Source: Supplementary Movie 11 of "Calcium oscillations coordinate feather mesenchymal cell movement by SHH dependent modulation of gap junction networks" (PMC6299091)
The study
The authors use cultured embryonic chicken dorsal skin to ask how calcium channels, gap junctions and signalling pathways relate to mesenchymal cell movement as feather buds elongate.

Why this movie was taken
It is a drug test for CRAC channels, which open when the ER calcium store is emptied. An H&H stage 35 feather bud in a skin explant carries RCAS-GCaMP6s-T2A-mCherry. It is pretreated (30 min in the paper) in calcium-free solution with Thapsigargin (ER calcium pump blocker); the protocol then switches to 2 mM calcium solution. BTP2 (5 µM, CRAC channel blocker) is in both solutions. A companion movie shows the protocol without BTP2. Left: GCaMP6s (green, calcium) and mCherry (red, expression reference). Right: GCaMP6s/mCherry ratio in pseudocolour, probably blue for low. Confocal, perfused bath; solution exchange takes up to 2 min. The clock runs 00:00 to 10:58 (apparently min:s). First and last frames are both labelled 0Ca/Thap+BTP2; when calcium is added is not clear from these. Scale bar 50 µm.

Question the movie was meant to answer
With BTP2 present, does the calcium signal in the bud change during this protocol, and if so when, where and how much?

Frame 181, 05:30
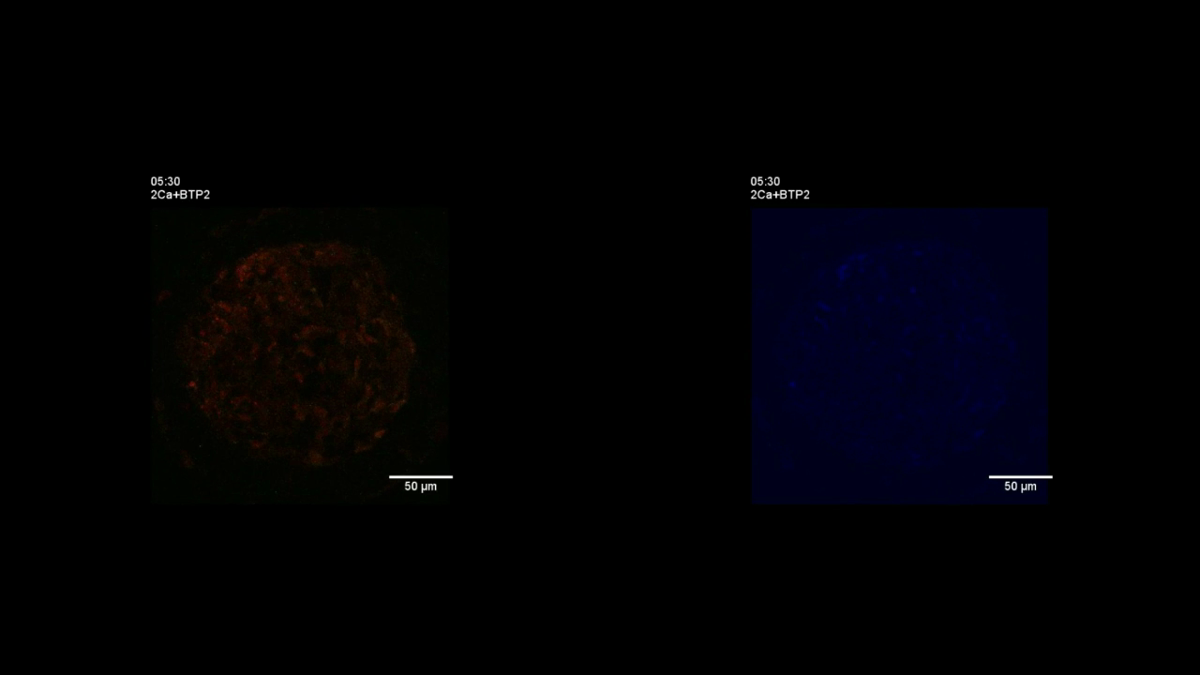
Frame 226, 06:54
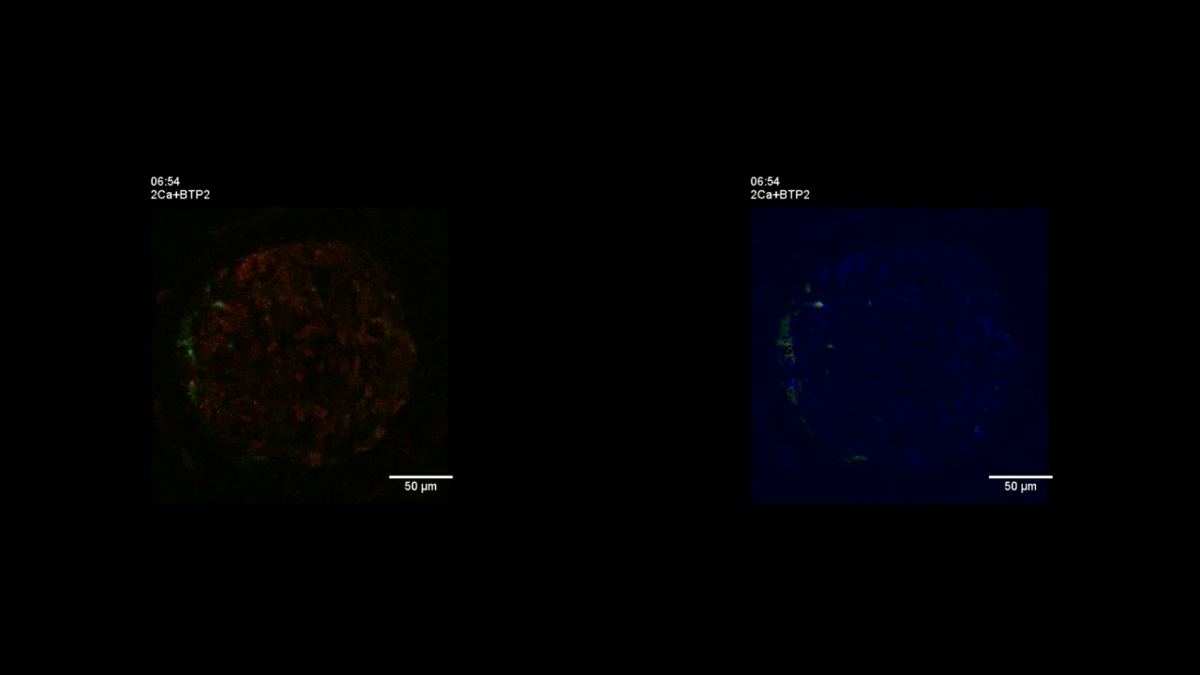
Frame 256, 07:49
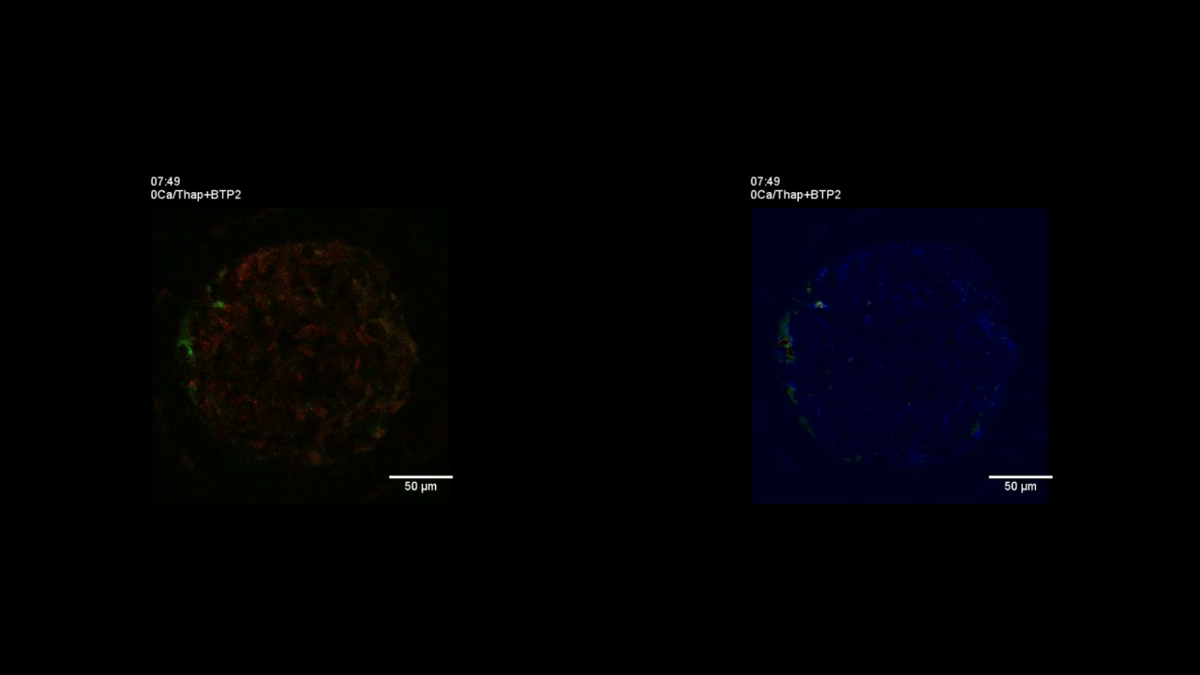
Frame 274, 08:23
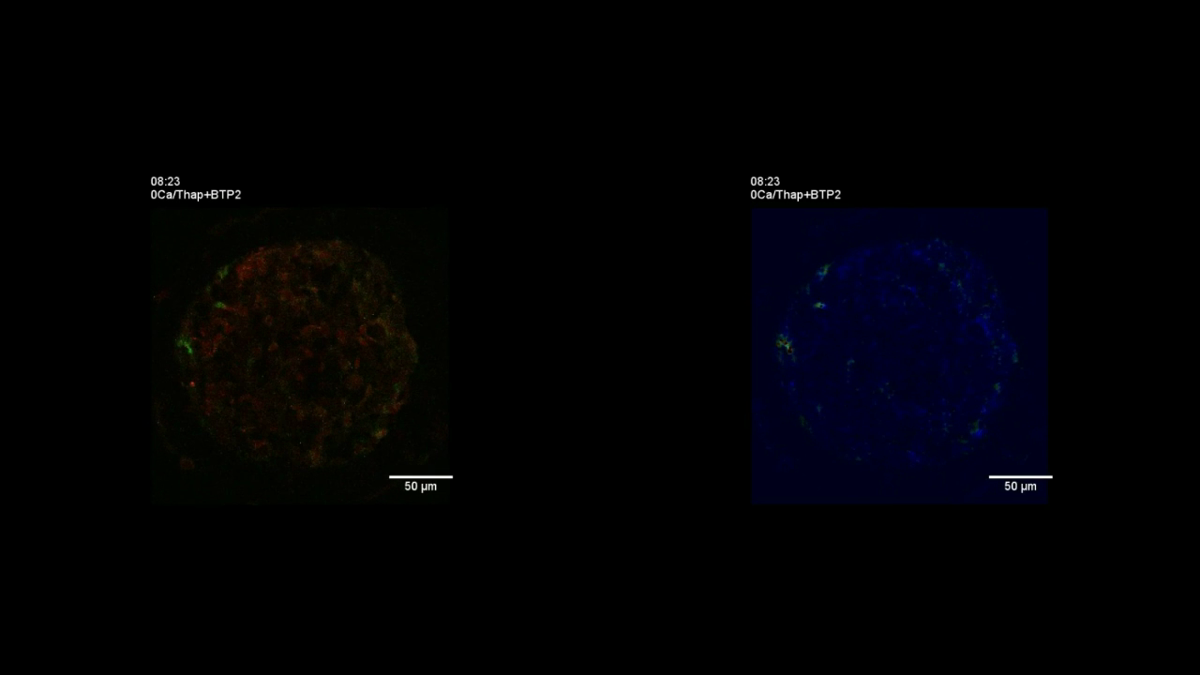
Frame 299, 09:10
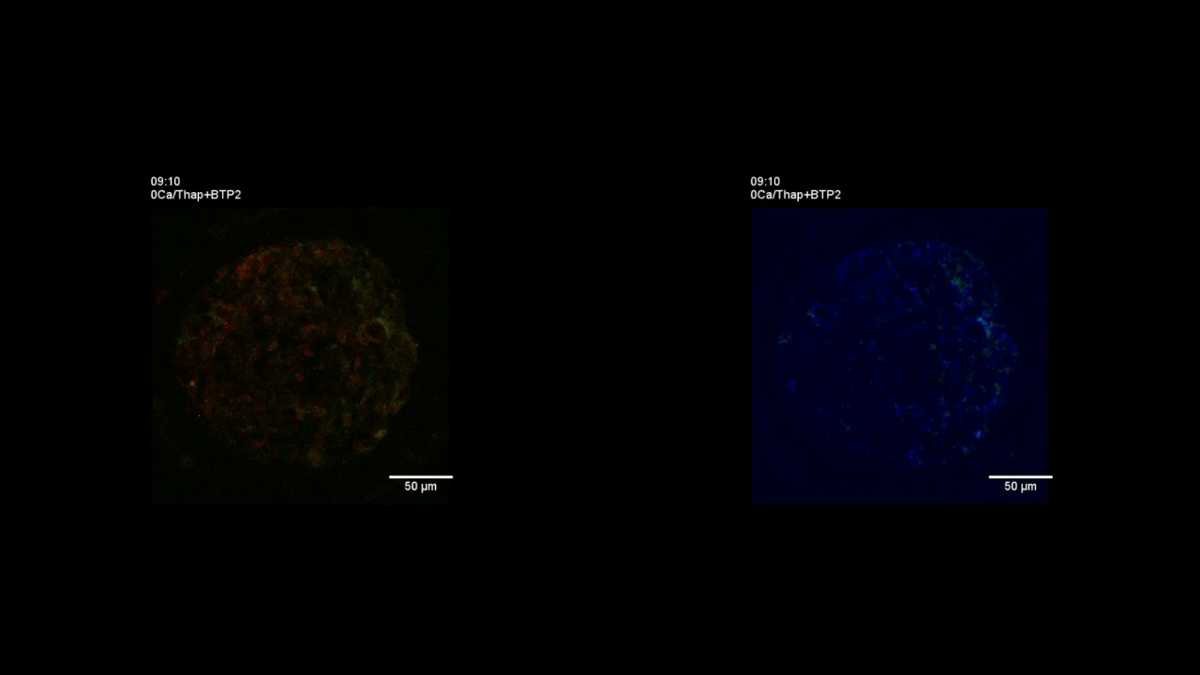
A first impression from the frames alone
The entry that escapes BTP2 is concentrated at the bud margin, where drug access should be at least as good as in the core. Seen: from about 06:05 marginal patches reach the top of the ratio scale and the flank averages about 4.5 times baseline, while the core is at about 1.5 times by 07:49. According to the notes, the companion bud's core responds fully. Inference: if residual entry came from poor drug penetration, the core should escape most. A marginal escape instead suggests a BTP2-insensitive route, a different Orai make-up, or local damage in these cells. Earlier arrival of calcium at the edge is a simpler partial explanation.

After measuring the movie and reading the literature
Bud edge escapes calcium-channel block first, not alone
In the one chick feather bud filmed with a calcium-channel blocker, a crescent of cells on one edge lights up before most of the bud, but it fades while the rest goes on rising, so the edge is an early place of escape from the drug rather than the only one.

The decisive limit comes first: only one bud with BTP2 was filmed, so nothing below says how often this happens. The paper's three BTP2 buds differ, one showing almost no rise. Cell type, drug level and channel identity cannot be tested in the movie.

The movie asks whether calcium still enters a store-emptied feather bud when CRAC channels are blocked. The first reader saw residual entry at the margin and inferred a BTP2-insensitive route, different Orai make-up or damage there.

The crescent is real. Patches along about 110-120 um of the left flank rise far above noise; 11 of the 14 larger early patches lie within 20 px of the edge, though 3 interior ones are just as early. The crescent reaches 4.1 times baseline at 467 s, the core 1.4. mCherry rises in 13 of 14 patches, far less than green, so movement or bleed-through adds a little.

The escape does not stay there. Rim exceeds core in 10 of 12 sectors at 467 s but in 3 of 12 at 631 s. The outer 20 px goes from 87% of the summed rise to 44%, its share of area. Without the left rim the bud still ends at 2.4 times baseline. The reader's window caught the first phase of a sequence.

Without BTP2, every sector and depth of the companion bud starts within 356-379 s, rim before core in 6 of 12. With BTP2, rim leads core in 9 of 12, reversed in 3, and only 2 of 12 rim sectors start as early as in the control. A weaker response crosses any threshold later: shrinking the control to BTP2 size accounts for about 20-30 s. That nearly explains the left core, but not the deep right tissue, about 100 s later still.

The preferred account is an incomplete, graded block with boundary cells on one flank escaping early. Elongated cells line the anterior boundary, and STIM1 looks stronger in the outer layer, but the crescent's own resting ratio is not raised and polarity is unmarked. Of five other movies, one shows a comparable crescent, under a different drug and stimulus; with PMA the response is interior. Unequal drug access remains open: the authors report that a dye reached only superficial cells. A BTP2-resistant channel is not excluded, but the late escape of the rest of the bud removes the main reason to propose one.

Fig. 2j already plots the residual rise and shows the patches. Only the order and its contrast with the control are added. This is a modest finding.

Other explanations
(a) Outside-in calcium arrival plus a weak response crossing a threshold late, about 20%. FOR: when the control trace is shrunk to a peak of 2.4-fold, onset moves to about 379-398 s, so about 20-30 s of delay comes from weakness alone; the control rim on the right and lower side leads its core by about 7-11 s. AGAINST: right deep tissue with BTP2 starts at 486-488 s, about 100 s beyond the matched control, and half-times with BTP2 spread over 396-555 s. The left core, 390-420 s, is only slightly later than the matched control and does not count against it.
(b) Uneven BTP2 access or loss, about 15%. FOR: a dye labelled only the most superficial layer after H&H 31; BTP2 acts only from outside the membrane in RBL-1 cells. Whether the margin gets more drug than the core is untested, so the reader's premise is open.
(c) BTP2-insensitive route or different Orai make-up in the crescent, about 8%. FOR: 13 of 14 patches peak at ratios of 1.0-1.7, near the control whole-bud peak of about 1.5 in Fig. 2i (a check crop); ORAI2 rises in H&H 35 epithelium in Fig. 1c. AGAINST: the rest of the bud escapes as well.
(d) Local damage, about 4%: no dye data; crescent calcium falls again.
(e) Focus, movement or display artefact as the whole cause, about 3%: mCherry rises in 13 of 14 patches, but by far less than the 4- to 19-fold green.

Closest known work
Nearest: PMC6299091 (opened), the source. Same bud; residual rise plotted and patches visible in Fig. 2j. Left as new: the measured order (one rim first, then opposite flank and core, then loss of rim enrichment) and its contrast with the near-simultaneous control. PMC13750932 (passages opened): BTP2 blocks CRAC current only from the extracellular side in RBL-1 cells; no tissue pattern. PMC11161087 (opened): gap junctions in feather patterning; the passages found have no CRAC or BTP2 data. PMC5149554 (opened, BTP2 search gave no match): store-operated channels of embryonic cortical neurons. PMC6404591 (opening of abstract only): calcium activity in kidney mesenchyme explants. In 7 title-and-abstract searches no map of where a tissue first escapes BTP2 was found.

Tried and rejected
Drift, duplicates and saturation: do not produce the crescent. My earlier wording that mCherry changes little was wrong for single patches: 13 of 14 rise. Earlier wording that all control depths start within 361-374 s was for broad shells; by sector it is 356-379 s. Earlier reading of Fig. 1d as uninformative is withdrawn: STIM1 is darker in the outer layer. Movie 9 opened as a further test: resting rim is greener, but the KCl response is in the interior, against a general 'rim responds under any blocker' rule. Movie 8: ratio in its crescent was 0.25-0.51 before the rise against 0.16-0.23 in the core, falling before it rose, and the ROI was drawn after movement had begun: weak support only. One difference map of Movie 5 used a baseline inside the KCl response and is not used; a check replaces it. Bright outer cells in the control lie further out than the crescent and were not treated as the same cells. Control edge mask is ragged, so the inscribed circle was used for rim share: 0.41-0.43 against area 0.39. Amplitude-matched timing assumes that the response keeps its shape. Grey levels not compared across movies (different backgrounds); ratios come from compressed display channels and are approximate.

